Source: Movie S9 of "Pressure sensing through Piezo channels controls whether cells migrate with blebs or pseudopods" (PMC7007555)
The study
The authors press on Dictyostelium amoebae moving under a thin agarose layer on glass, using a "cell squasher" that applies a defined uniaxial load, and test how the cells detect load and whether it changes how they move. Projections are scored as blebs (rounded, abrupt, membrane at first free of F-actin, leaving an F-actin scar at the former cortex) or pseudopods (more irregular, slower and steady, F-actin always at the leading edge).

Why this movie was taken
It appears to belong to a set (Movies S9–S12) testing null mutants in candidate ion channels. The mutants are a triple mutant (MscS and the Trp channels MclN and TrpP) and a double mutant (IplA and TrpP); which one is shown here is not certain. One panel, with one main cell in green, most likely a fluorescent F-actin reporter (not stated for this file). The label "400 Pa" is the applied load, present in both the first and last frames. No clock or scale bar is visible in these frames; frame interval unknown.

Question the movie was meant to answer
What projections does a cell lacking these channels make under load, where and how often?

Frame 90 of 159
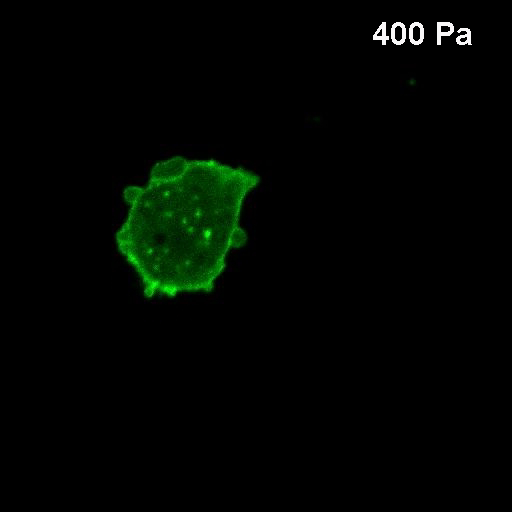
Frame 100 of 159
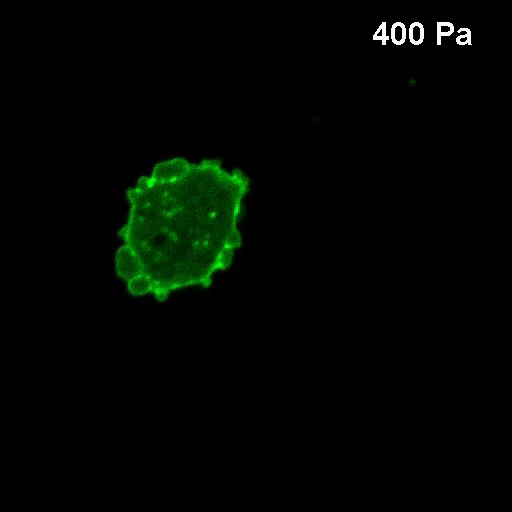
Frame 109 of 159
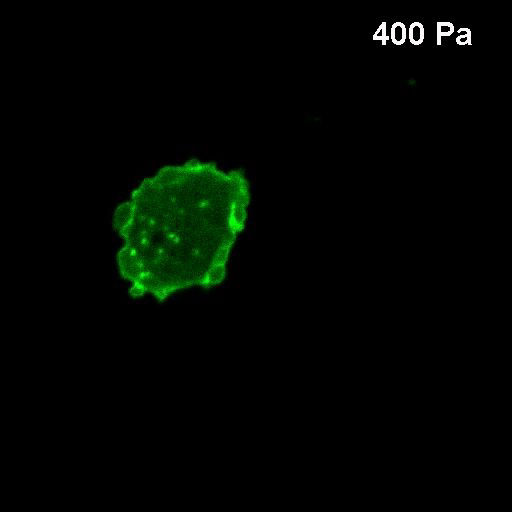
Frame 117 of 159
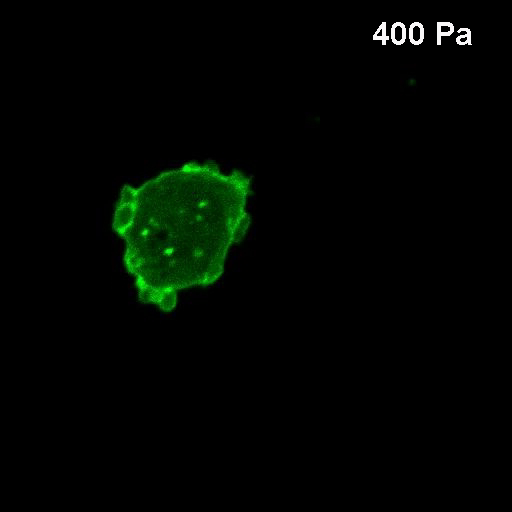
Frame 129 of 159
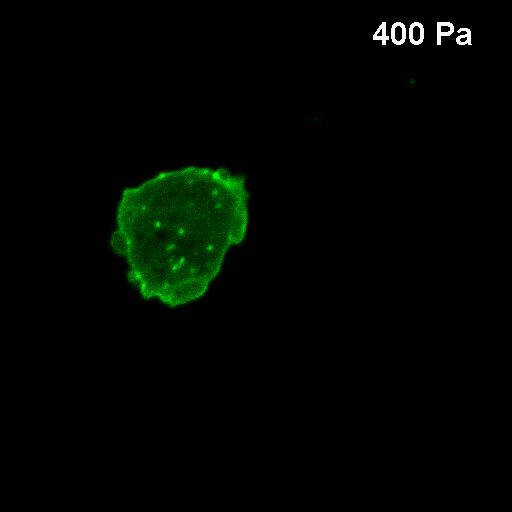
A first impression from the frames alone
A detached cortex gains F-actin instead of only being dismantled. Seen: the scar thickens into a bright bar at frame 104 and condenses toward the lower neck by 109-113, with its signal at least doubling by the earlier measurement, before dimming by 117. Known: scars usually disassemble. Inference: its site next to the failed pseudopod suggests that it may still carry active nucleators or receive actin from the collapsing tip, so a scar may not be inert. Membrane contact during partial retraction is another route.

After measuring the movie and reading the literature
One detached cell cortex brightens before it fades
In one event in one squashed amoeba, the actin skin left behind by a membrane blister became more than three times brighter in the imaged plane before it faded; most other abandoned patches in that cell did not clearly do this, and whether new actin was built is untested.

What is missing comes first. Whether this scar built new actin needs a z-stack, a myosin or nucleator marker, or photobleaching; none exists for this movie. The test of the pseudopod link came out negative.

Dictyostelium blebs form when membrane peels off the actin cortex and leaves it behind as a scar, normally described as disassembling while a new cortex forms. The first reader saw one scar brighten instead.

That is real, in one event in one cell. With repeat frames removed, the cytosol-subtracted integrated signal rises from 11.2k at frame 97 to 41.1k at frame 106 and falls to 21.4k by frame 117. The rise begins as the membrane lifts, so folding during retraction cannot start it. Scar plus flanking cortex goes from 41.7k to 70.0k; one flanking stretch dims, by far too little to supply the gain, and control cortex dims. The reader's first refuting condition, a constant sum, is therefore not met; the second, a folded sheet, is untestable in one plane.

Several results count against a strong reading. An automatic survey that catches the event late scores it at 1.54x, unremarkable among 83 bleb-like events. Whole-cell excess signal rose over the same period, though that sum is sensitive to the cytosol estimate. By the paper's scar definition, 8 of 35 clean scars rise more than 20% above their detachment value, 2 of 35 more than 50%, and 14 of 35 fall; the focal bleb did not pass that filter. A looser measure gives a 1.3-fold transient here, 1.16-fold in 13 blebs of the double mutant and none in 8 blebs of sm03, which has another reporter.

A failed pseudopod supplying actin would predict loss from the corner during the rise and stronger scars nearby. The corner lost signal earlier and then partly recovered, and gain was unrelated to distance in 35 blebs. Published work places SCAR, WASP and Arp2/3 away from bleb sites.

The source text does not mention brightening in the passages read, but its one plotted scar bumps upward at 2 s before decaying (Fig. S2c). Figures 2 and 4-7 and the channel-mutant supplement pages were not opened. The nearest study found myosin II accumulating on scars without more F-actin, so contraction of the sheet into the imaged slice of a 3.4 um tall cell is a near-equal rival: 38% against 40% for a net gain. What is left as new is one scar with a severalfold in-plane rise; its cause is open.

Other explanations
(1) Out-of-plane contraction or folding of the vertical cortical curtain into the slice, about 38%: untested. Squashed cells are 3.4 um tall, more than a typical confocal section (inference). PMC9037949 reports myosin II building up on scars within about 12 s without an F-actin increase, which fits contraction without assembly. (2) Overlap with new bleb cortex or neck in a narrow bleb, about 14%: may add at the lower corner f106-113; at f101-105 rim and bar are separate and the bar is brighter. (3) In-plane sliding or inflow from the tip, about 5%: disfavoured by mass balance and timing. (4) Focus, gain, saturation or compression, about 3%: disfavoured by controls.

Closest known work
PMC9037949 (opened; nearest): 39 blebs in 19 Dictyostelium cells; myosin II builds up as the scar degrades, without a commensurate F-actin increase. Left as new: one scar whose F-actin signal itself rises severalfold in plane before fading. PMC6375592 (opened): LifeAct scar loses signal stepwise; opposite sign. PMC7007555 (source, opened): scars linger, coronin on scars, one plotted scar with a small early bump. PMC5800805 (opened): SCAR, WASP and Arp2/3 do not localize to bleb formation sites, against residual pseudopod nucleators. PMC13064307 (opened): only mentions scars at bleb borders. PMC12699424 (abstract only): old cortex completely degraded. PMC3998804 could not be opened.

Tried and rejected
First crops were at the wrong place. Survey in a check was too lenient (geometry and pseudopod growth inflate ratios). A check: 83 bleb-like events, median peak ratio 1.38 against 1.16 in 153 loose controls; focal event 1.54, not extreme. A check: 79 main-movie events, median trajectory peaks at 1.32x against about 1.00x in 78 quiet-cortex controls, 57% against 19% above 1.3x, but this includes bleb-lumen haze and retracting blebs. A check, the paper's scar definition with 35 persistent deep blebs: median 115 before, 90-97 just after detachment, then slowly down; later maximum over detachment value has median 1.05, above 1.2 in 8 of 35, above 1.5 in 2 of 35, below 1 in 14 of 35. The focal bleb (shallow, stepwise) did not pass that filter, so its rank there is unknown. General scar brightening, pseudopod proximity and tip inflow are not supported. Myosin measurement failed and counts for nothing.

